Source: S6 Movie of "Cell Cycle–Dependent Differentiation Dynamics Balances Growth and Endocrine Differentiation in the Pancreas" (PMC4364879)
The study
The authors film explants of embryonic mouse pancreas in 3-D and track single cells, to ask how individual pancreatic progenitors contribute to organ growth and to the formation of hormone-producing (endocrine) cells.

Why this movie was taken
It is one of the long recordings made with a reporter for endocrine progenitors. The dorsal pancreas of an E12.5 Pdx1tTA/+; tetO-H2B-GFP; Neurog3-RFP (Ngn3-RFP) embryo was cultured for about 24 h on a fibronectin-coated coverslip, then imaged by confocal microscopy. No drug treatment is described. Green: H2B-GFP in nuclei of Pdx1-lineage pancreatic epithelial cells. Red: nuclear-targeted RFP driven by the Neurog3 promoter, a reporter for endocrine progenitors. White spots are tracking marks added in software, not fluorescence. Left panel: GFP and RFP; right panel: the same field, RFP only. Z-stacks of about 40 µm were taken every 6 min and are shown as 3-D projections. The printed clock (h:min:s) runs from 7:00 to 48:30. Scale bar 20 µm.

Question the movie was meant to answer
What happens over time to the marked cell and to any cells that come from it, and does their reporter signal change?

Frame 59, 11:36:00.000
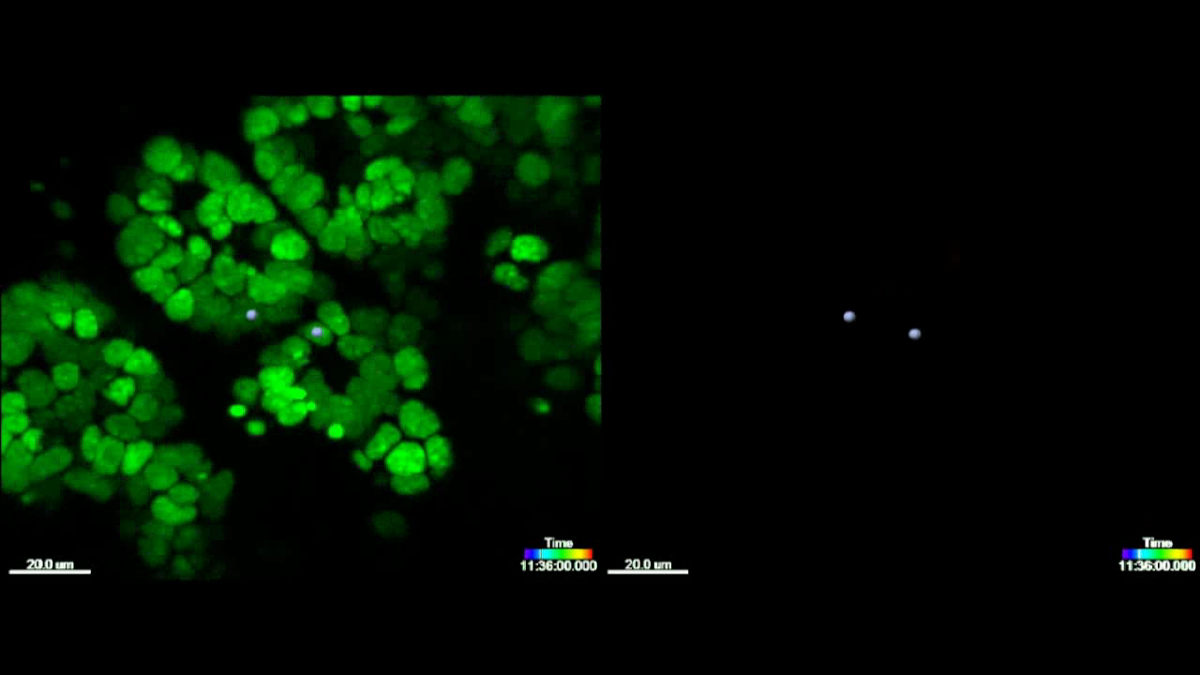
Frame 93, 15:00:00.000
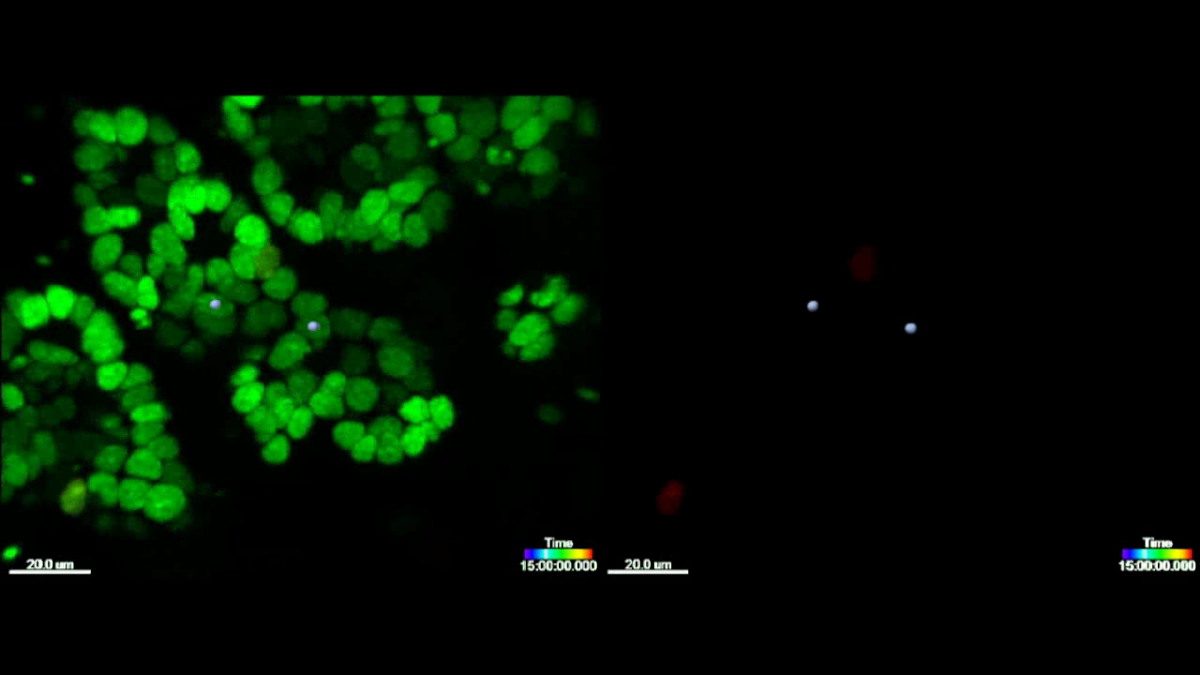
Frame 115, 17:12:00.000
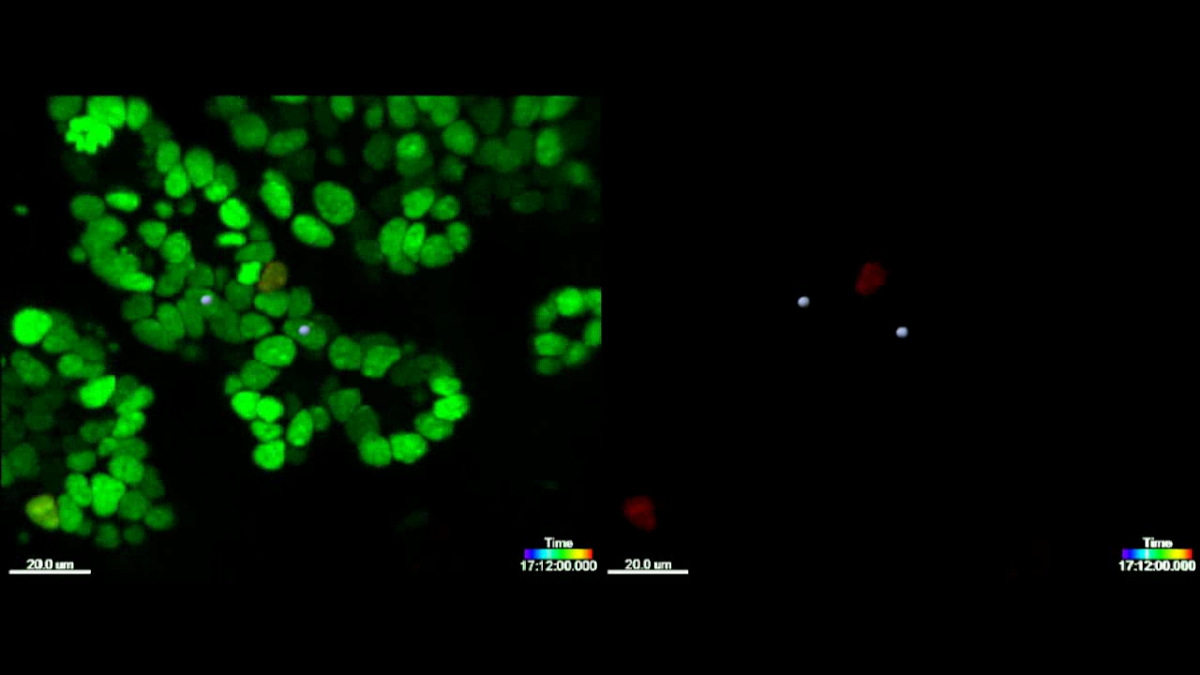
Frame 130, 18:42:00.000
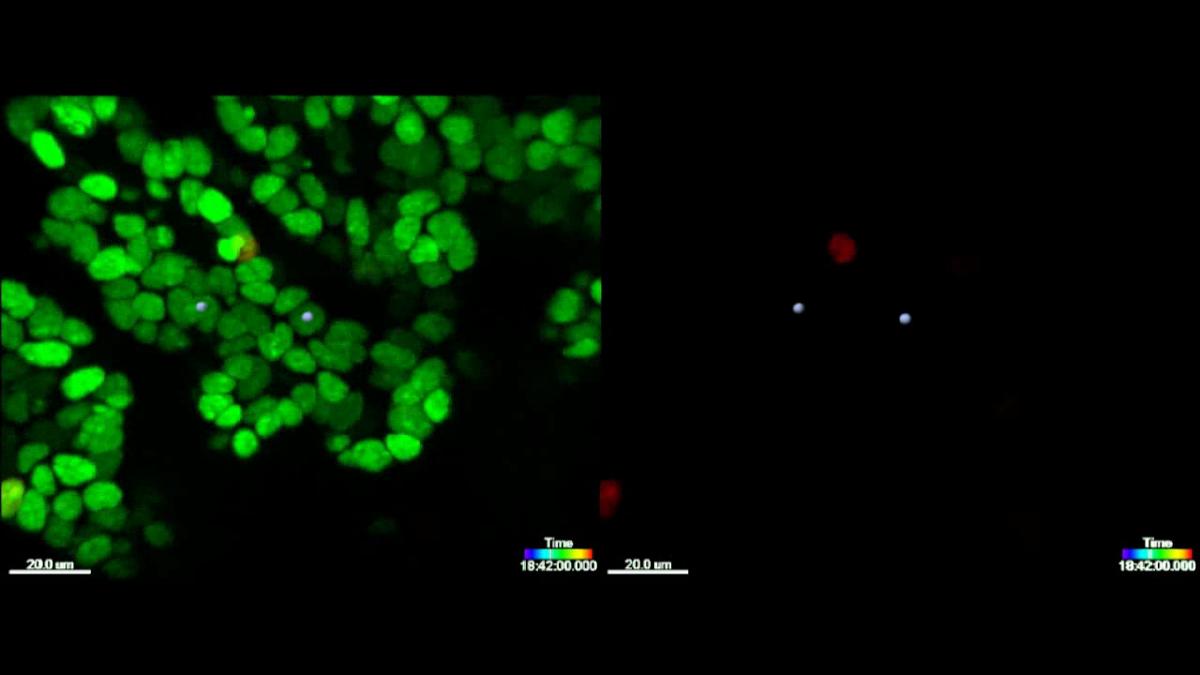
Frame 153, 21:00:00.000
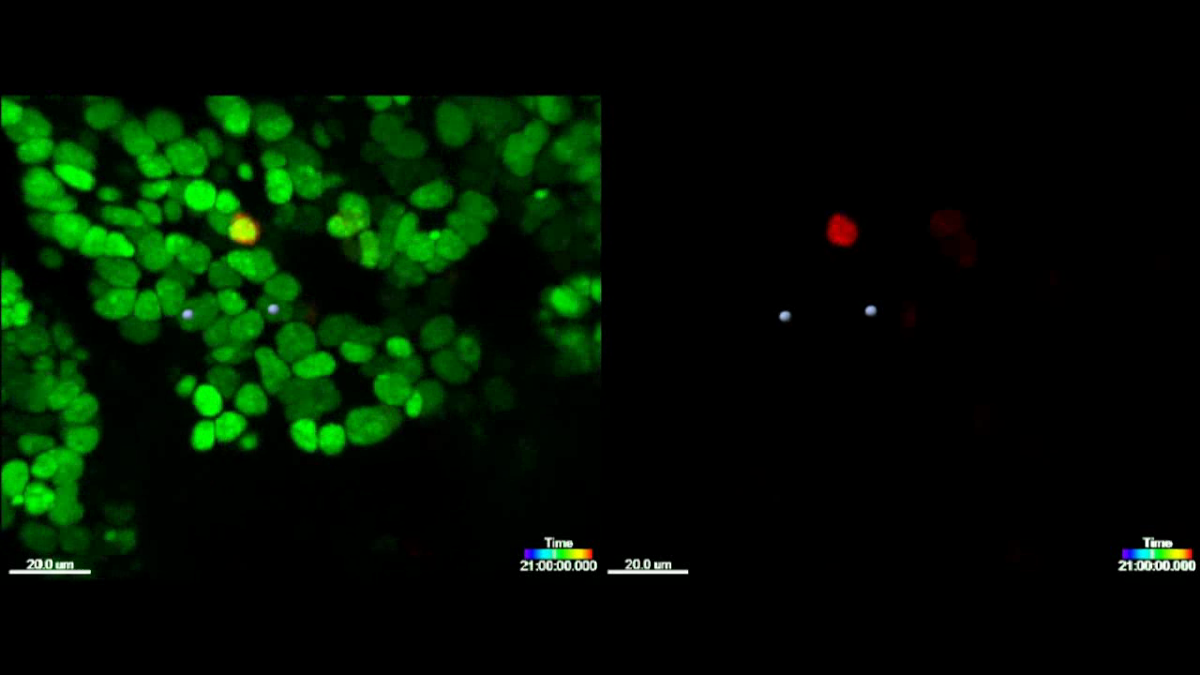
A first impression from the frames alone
One division gives an endocrine-committed cell that is not seen to divide and a reporter-negative sister that divides again. Seen: after the 9:18-9:30 division, one sister turns Neurog3-RFP-positive and stays positive and undivided to 48:30. The other stays negative and divides at 42:06-42:12. Established: Neurog3 usually accompanies cell-cycle exit. Inference: the clone produced one differentiating and one proliferating branch. This could balance progenitor maintenance against endocrine output, but one clone cannot show that it is a programme rather than chance. The second division rests on tracking of very dim nuclei.

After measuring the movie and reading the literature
One sister becomes endocrine, the other keeps dividing
In one filmed family of pancreatic cells, one daughter switches on an endocrine reporter and is not seen to divide while its unmarked sister divides about 33 hours later, which is what the authors made and published this movie to show.

What cannot be settled here comes first. Cell-cycle exit, hormone fate and mechanism are untested, raw z-stacks are unavailable, and the second division is dim. One clone cannot separate programme from chance.

Within those limits, the observation holds in 1 of 1 marked clone. The progenitor enters an evident mitosis at frames 26-28 and carries two marks by frame 32. The sisters then differ. One leaves RFP background for good at frame 166, about 12.8 h after birth, peaks near frame 273 and declines without vanishing by 48:30. A red nucleus lies under its mark in all 237 frames from 200 to 436; the odd large shapes are contact with a faint neighbour rather than a split. The other sister stays at background apart from three short excursions. The red object is then centred 14-26 px off the mark, and looks like a neighbouring nucleus, though overlap at frames 328-330 leaves slight doubt. At frame 369 its mark becomes two, and neither shows sustained red. I could not resolve a metaphase, and nuclear GFP is about half the field median, but an oval nucleus gives way to two small bodies.

The measure works elsewhere: both sisters turn positive in S7, and in S8 a positive cell yields two positive cells. S8 and Fig 6 also show that the reporter does not absolutely bar division; the paper counts three cases, on average 1.7 h after onset.

The reading is the authors' own. Fig 3C prints this clone with its tree; Fig 3D-G shows it fixed, one cell RFP+ and two called SOX9+, although their SOX9 looks weak to my eye. The paper reports 27 mixed pairs, 14 with a dividing negative sister, and plots lag and doubling times that include values like 12.8 h and 32.7 h.

The first reader asked whether mixed pairs exceed chance. They do not. From the supplement's in vivo counts of 146, 34 and 21, I recalculate 132, 62 and 7 under independence: mixed pairs are fewer, matched pairs more frequent (p about 2e-10). The authors infer stochastic induction of one daughter after division, and priming before division for matched endocrine pairs. They also model reporter misclassification.

A swapped track at the second division remains the main rival, at about 6%. The finding is real but already published as this movie's content, so interest is low.

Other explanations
1) Track swap at the second division, about 6%: for, dim crowded nuclei and no plate; against, the dim nucleus is followable and the authors matched the tracked cells to the endpoint stain.
2) Negative sister is in fact a silent or weak reporter cell, about 2%: for, 11.6% of EYFP+ cells never become RFP+, RFP lags EYFP by 4.7 h, the authors themselves model 11.6% misclassification of symmetric as asymmetric (S10 Fig), and three brief rises; against, negative for about 26 h after its sister's onset while R/R sisters differ by 0.8 h, and it divided, with progeny called SOX9+.
3) RFP asymmetry is a neighbour or display artefact, under 1%: the red nucleus stays under the mark in 237 of 237 frames.
Separate from the pair's identity: the RFP+ cell might divide later. The paper has 3 RFP+ divisions, at 1.7 h after onset on average, so division after 26 h would be unusual but is not excluded.

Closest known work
PMC4364879 (opened; the source): same clone, same reading, plus counts, stain and model; nothing is left as new. PMC5605525 (opened at passages): same group, in vivo clones from E9.5 founders with stochastic priming; not filmed sister pairs. PMC7541446 (opened at passages): fixed clonal tracing of islet progenitors, stochastic proliferation after commitment; no filmed mixed pair. PMC6085117 (abstract only): clonal tracing of pancreas precursors.

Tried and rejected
Negative sister turning positive: three brief rises, attributed to an adjacent nucleus, with overlap not fully excluded at frames 328-330. Missed division of the positive sister: large low-solidity shapes were checked and are contact with a neighbour. Repeated frames: only around the divisions. GFP halving at division: not usable because of panel offset and display steps. Positive control: the same measure rises above 220 on both S7 sisters and above 230 on the S8 pair. Mixed pairs commoner than chance: refuted by the paper's counts. The searches returned no other filmed mixed pair in openly licensed abstracts.

